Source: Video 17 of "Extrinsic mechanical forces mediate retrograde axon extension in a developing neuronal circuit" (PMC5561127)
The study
The authors use live imaging, perturbations and laser ablation in zebrafish embryos to ask how the cells of the olfactory placode, a cluster of neurons beside the brain, move and form axons, and what forces are involved.

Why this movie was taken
It gives examples of cutting single cell/cell contacts with a two-photon laser; the speed at which the ends (vertices) of a cut contact separate serves as a proxy for its tension before the cut. Embryos are ngn1:gfp (green, early-born placode neurons) at about 14-18 somites, injected with mbCherry mRNA (magenta, cell membranes). The movie opens with a title card, then shows two panels, probably one contact perpendicular and one parallel to the brain surface in the placode centre; which is which is not confirmed. In the matching figure, blue bars mark the vertex-vertex distance before ablation and yellow bars the distance right after. A clock in seconds is printed; the last frame reads 4 s. Frame interval and scale are not stated for the movie.

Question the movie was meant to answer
How do the ends of a cell contact behave after it is cut, and does this depend on the contact's orientation?

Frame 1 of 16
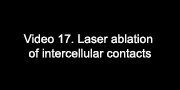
The olfactory placode is a cluster of young neurons beside the zebrafish forebrain. At about 14-18 somites its cells are still gathering into a compact group: those at the front and back ends converge on the centre, and cell bodies then move away from the brain while their axons stay attached to it, so the axons lengthen from the cell-body end (PMC11666240). The early-born neurons are marked here by ngn1:gfp. Neighbouring cells press and adhere along shared contacts, outlined by membrane mbCherry, and several contacts meet at each vertex. In other tissues, actomyosin in the cortex beneath the membrane pulls along a contact, cadherin adhesion couples that pull to the neighbours, and forces from surrounding tissue add to it. A vertex stays put while these pulls balance.

Cutting one contact with the two-photon laser removes one pull, so the vertices at its ends should spring apart if it was under tension. Because drag from cytoplasm and neighbours also slows them, initial recoil speed reports tension relative to friction, not absolute force. Comparing contacts perpendicular and parallel to the brain asks whether tension in the placode has a preferred direction, as might be expected if cells are being pulled or squeezed along one axis.

This frame is only the title card, naming ablation of intercellular contacts; no cells are visible, so the contacts' state before the cut cannot yet be judged.

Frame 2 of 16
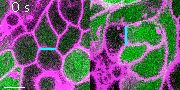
Both chosen contacts appear to be still intact at 0 s, with their vertices held in place by neighbouring cells, so this is the balance of forces before the cut. In one panel, the contact joins two cells with faint ngn1:gfp. The side neighbours' membranes, outlined by mbCherry, bend inward where they meet its ends, as expected if the contact pulls on its vertices and the adjoining contacts pull back. Cell pressure and adhesion also shape these angles, so they cannot give the tension by themselves.

In the other panel, a cell with little or no ngn1:gfp borders a strongly expressing neuron. The dark cell may be a later-born neuron or a non-neuronal cell. The two examples therefore differ in cell partners as well as orientation, which could affect their recoil. The bars spanning each vertex pair set the starting length and partly hide the membrane; no recoil is visible yet.

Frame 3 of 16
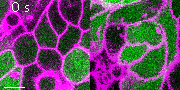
The cells have not moved: the clock still reads 0 s and this is the same pre-cut moment. With the bars gone, the membranes beneath them confirm that both contacts are intact.

Between the two faint ngn1:gfp cells, mbCherry runs as a thin, unbroken and nearly straight line from vertex to vertex. A straight contact suggests similar pressure in the two cells and is compatible with tension along it, but does not show how strong that tension is. The contact between the GFP-poor cell and the bright neuron is fainter and less even, perhaps because its membranes are tilted relative to the optical plane. Patches of mbCherry just inside the GFP-poor cell are probably internalised membrane or small folds. Because mbCherry marks membrane rather than myosin or cadherin, these differences do not tell us which contact is tenser; only the response to the cut can test that.

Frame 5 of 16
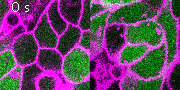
The placode cells are still in mechanical balance, and neither contact has been cut. The clock stays at 0 s, but fresh images show the vertices holding their positions to within the flicker of the membrane signal. mbCherry still runs unbroken between the two faint ngn1:gfp cells, and the contact beside the GFP-poor cell also persists.

This stillness fits what is known from other tissues, where actomyosin usually remodels contacts over tens of seconds to minutes, so little drift is expected in under a second. It does not mean the contacts are slack, since a tense contact stays still too if its neighbours pull back equally. It does provide the baseline: a sudden separation of vertices later could be attributed to the cut.

The mbCherry patches inside the GFP-poor cell persist in the same places. Their outlines vary no more than the membranes around them, so this interval cannot say whether they are internalised membrane or folds.

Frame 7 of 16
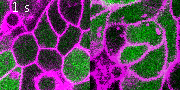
The placode cells are still in force balance at 1 s, and there is no sign yet that either contact has been cut. The vertices at both ends keep their spacing, mbCherry runs unbroken between the two faint ngn1:gfp cells, and the side neighbours keep their inward bends. The contact between the GFP-poor cell and the bright neuron looks a little more ragged, but its signal varies as much from image to image throughout, so this is not evidence of damage.

The baseline is now about a second long. Slow drift from cell movement or contact remodelling is therefore too small to see on this timescale, which would make a later abrupt separation easier to assign to released tension.

The mbCherry patches in the GFP-poor cell stay in place, so whatever membrane they contain is not moving detectably within a second.

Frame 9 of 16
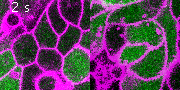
The placode cells remain in force balance at 2 s, with no sign that either contact has been cut. Between the two faint ngn1:gfp cells, mbCherry still runs straight and unbroken, and the vertices at its ends have not separated. The GFP-poor cell keeps its outline against the bright neuron. Its contact remains grainy but no more so than in earlier images, and the mbCherry patches inside that cell stay in place.

The fluorescence adds a control. mbCherry holds nearly steady, so a later abrupt gap could not be put down to gradual fading. The GFP does fade: strongly expressing neurons have lost roughly 15-20% of their signal since 0 s, most likely by bleaching under the imaging beam, since all expressing cells dim together. Any later GFP change in one cell must therefore be judged against its neighbours. A gap in mbCherry alone would still not prove a cut, because the ablation laser could bleach the membrane marker locally without severing the cortex. Rapid outward movement of one or both vertices would be the stronger evidence that a load-bearing link had been broken.

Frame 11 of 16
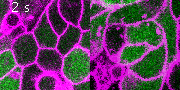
The placode cells are still holding their force balance late in the 2 s reading, with no sign that either contact has been cut. Between the two faint ngn1:gfp cells, mbCherry stays continuous, and the vertices at its ends keep their spacing. The GFP-poor cell also keeps its length of contact with the bright neuron; that border looks slightly cleaner, but its ends have not moved apart.

Elsewhere the tissue is equally quiet. Even the small, strongly mbCherry-labelled profiles at the edge of one group, whose outlines look uneven here, change no more than they have from image to image since the start, so this is noise in the membrane signal rather than cells moving. Over more than two seconds, neither the chosen contacts nor their surroundings show measurable displacement, which sets a strict test for recoil: vertices must jump well beyond this flicker between one image and the next.

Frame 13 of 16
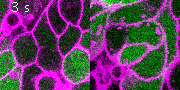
Both contacts have now apparently been cut, within the 3 s reading: the first image at that reading still shows them whole, and the next does not. Between the two faint ngn1:gfp cells, mbCherry vanishes along the contact except for short remnants near its ends, while nearby membranes stay outlined. The vertex on one side moves outward by about a tenth of the contact's length and its inward bend smooths into a gentle curve; the opposite vertex barely moves. Such a sudden change after a still baseline fits release of tension, with unequal recoil perhaps reflecting different resistance or pull from the neighbours.

The contact between the GFP-poor cell and the bright neuron also disappears, along with the mbCherry patch beside it, but its ends do not move apart. Instead, GFP appears to pass between the cells: the dark cell brightens by about two-thirds throughout its area, while its partner dims although uninvolved neurons brighten slightly. The most likely cause is cytoplasm flowing through a hole in the membranes; bleaching could dim the partner but not brighten the dark cell, and laser-induced autofluorescence should be strongest at the cut. The weak recoil could mean low tension, high drag or a cortex only partly severed; the orientations remain unconfirmed.

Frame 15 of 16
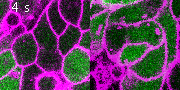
The tension released between the two faint ngn1:gfp cells was spent mostly in the first jump: through 4 s, about 0.7 s later if the clock runs evenly, the side membrane keeps its smoothed curve and the vertices move no further than flicker. The ends of the GFP-poor cell's lost contact also stay put. Probably neighbouring contacts and cortical elasticity quickly rebalanced the load, so recoil speed must be read from the first images after the cut. A slower phase cannot be excluded, because junctions cut in the frog embryo's epithelium were still followed separating over tens of seconds (PMC6424563).

mbCherry does not return along either contact, so no resealing or new membrane is visible. Repair usually takes longer than this, and a bleached but persisting membrane would also stay dark.

GFP continues to shift between the unequal pair. The GFP-poor cell is now almost twice as bright as before the cut, and the bright neuron has lost nearly a fifth of its signal, more than its uninvolved neighbours. The once sharp step between them has become a slope. This supports cytoplasm exchanging through an opening that is still incomplete in effect, since the two levels have not yet equalised. The membranes were therefore probably breached here, although the vertices hardly responded; low tension becomes a more likely reason than a laser pulse that merely bleached the contact.

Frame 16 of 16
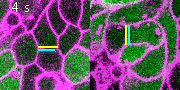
The cells show nothing new, because this is the same image as the last with the measured lengths added; what it gives is the outcome of the cuts. Between the two faint ngn1:gfp cells, the post-cut bar is about 18% longer than the pre-cut bar, supporting the reading that this contact was pulling on its vertices. The two bars are drawn flush at one end, so they do not show which vertex moved. The membranes do: most displacement is at the vertex whose neighbour's membrane smoothed outward, so the resisting or pulling forces at the two ends were probably unequal. The outer faces of the side membranes separate by only about a tenth, so the size of the recoil is approximate.

Beside the GFP-poor cell, the two bars match, so its vertices did not measurably separate. GFP exchange across that contact argues that the membranes were opened, so low net tension is a good explanation, though high drag or a cortex left partly intact could give the same result.

The pair therefore fits tension that depends on contact direction, as expected if forces act on the placode mainly along one axis. However, two contacts with different cell partners cannot establish this, and which lies perpendicular to the brain is unconfirmed; it needs recoil speeds from many cuts.

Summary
In the olfactory placode, each cell contact is one link in a network in which cortical pull, cell pressure and adhesion balance at the vertices. From 0 s until the first image at 3 s, both contacts stayed intact and their vertices still, so slow remodelling was negligible on this timescale.

By the next image, still at 3 s, mbCherry had disappeared along both contacts. Between the two faint ngn1:gfp cells, the vertex on one side jumped outward and the neighbour's inward bend smoothed, as expected when a pulling link is lost. Between the GFP-poor cell and the bright neuron, the ends did not move apart, but GFP rose in the first cell and fell in the second, probably because cytoplasm passed through opened membranes.

Through 4 s the vertices moved no further, probably because neighbouring contacts and cortical elasticity took up the load, with no visible resealing, while the GFP exchange continued. The bars show the first contact's vertex separation growing by about 18%, and no measurable change in the second. Actomyosin is the likely source of the pull, but it was not labelled.

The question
Partly answered. After a cut, the ends of a contact can spring apart within one image interval and then stop for at least the next 0.7 s or so, or hardly move. Frames 3 to 12 give the baseline, frame 13 the recoil, frame 15 the pause after it and frame 16 the measured lengths.

The two contacts, which run in different directions, responded differently, consistent with tension that depends on orientation. One example of each cannot show this, because cell partners also differ and local drag or completeness of the cortical cut may too. Which contact lies perpendicular to the brain is unconfirmed. The clock advances about one second every three images, so, if it runs evenly, the jump took about a third of a second or less; this bounds the relative recoil (roughly 10-18% of contact length in that time), but without a scale value it cannot be turned into a speed in micrometres per second.

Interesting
1. Recoil was lopsided: most of the displacement came from one vertex. That neighbour may pull harder or yield more easily. I am fairly confident of the asymmetry, judged from the membranes rather than the bars, but not of its cause. Cutting many contacts while imaging myosin, and tracking both vertices, would test it.

2. After the cut, the GFP-poor cell nearly doubled in ngn1:gfp signal while its bright partner lost nearly a fifth, although uninvolved neurons did not fall below their pre-cut level. I am fairly confident that cytoplasm was exchanged, so this contact was probably breached rather than merely bleached, yet its vertices stayed put. A difference in level remained at 4 s, so mixing was incomplete. Between the two faint cells, one dimmed and the other changed little, which leaves exchange there uncertain. An injected dye, a calcium reporter and longer imaging would show how large the openings are and whether they reseal.

3. The contact with little recoil joined cells of unequal ngn1:gfp level, whereas the recoiling one joined faint cells of more similar level. Contact tension might depend on cell identity or differentiation as well as direction. This is speculative from two contacts. Ablating same-type and mixed contacts at matched orientations, with myosin and cadherin reporters, would test it.

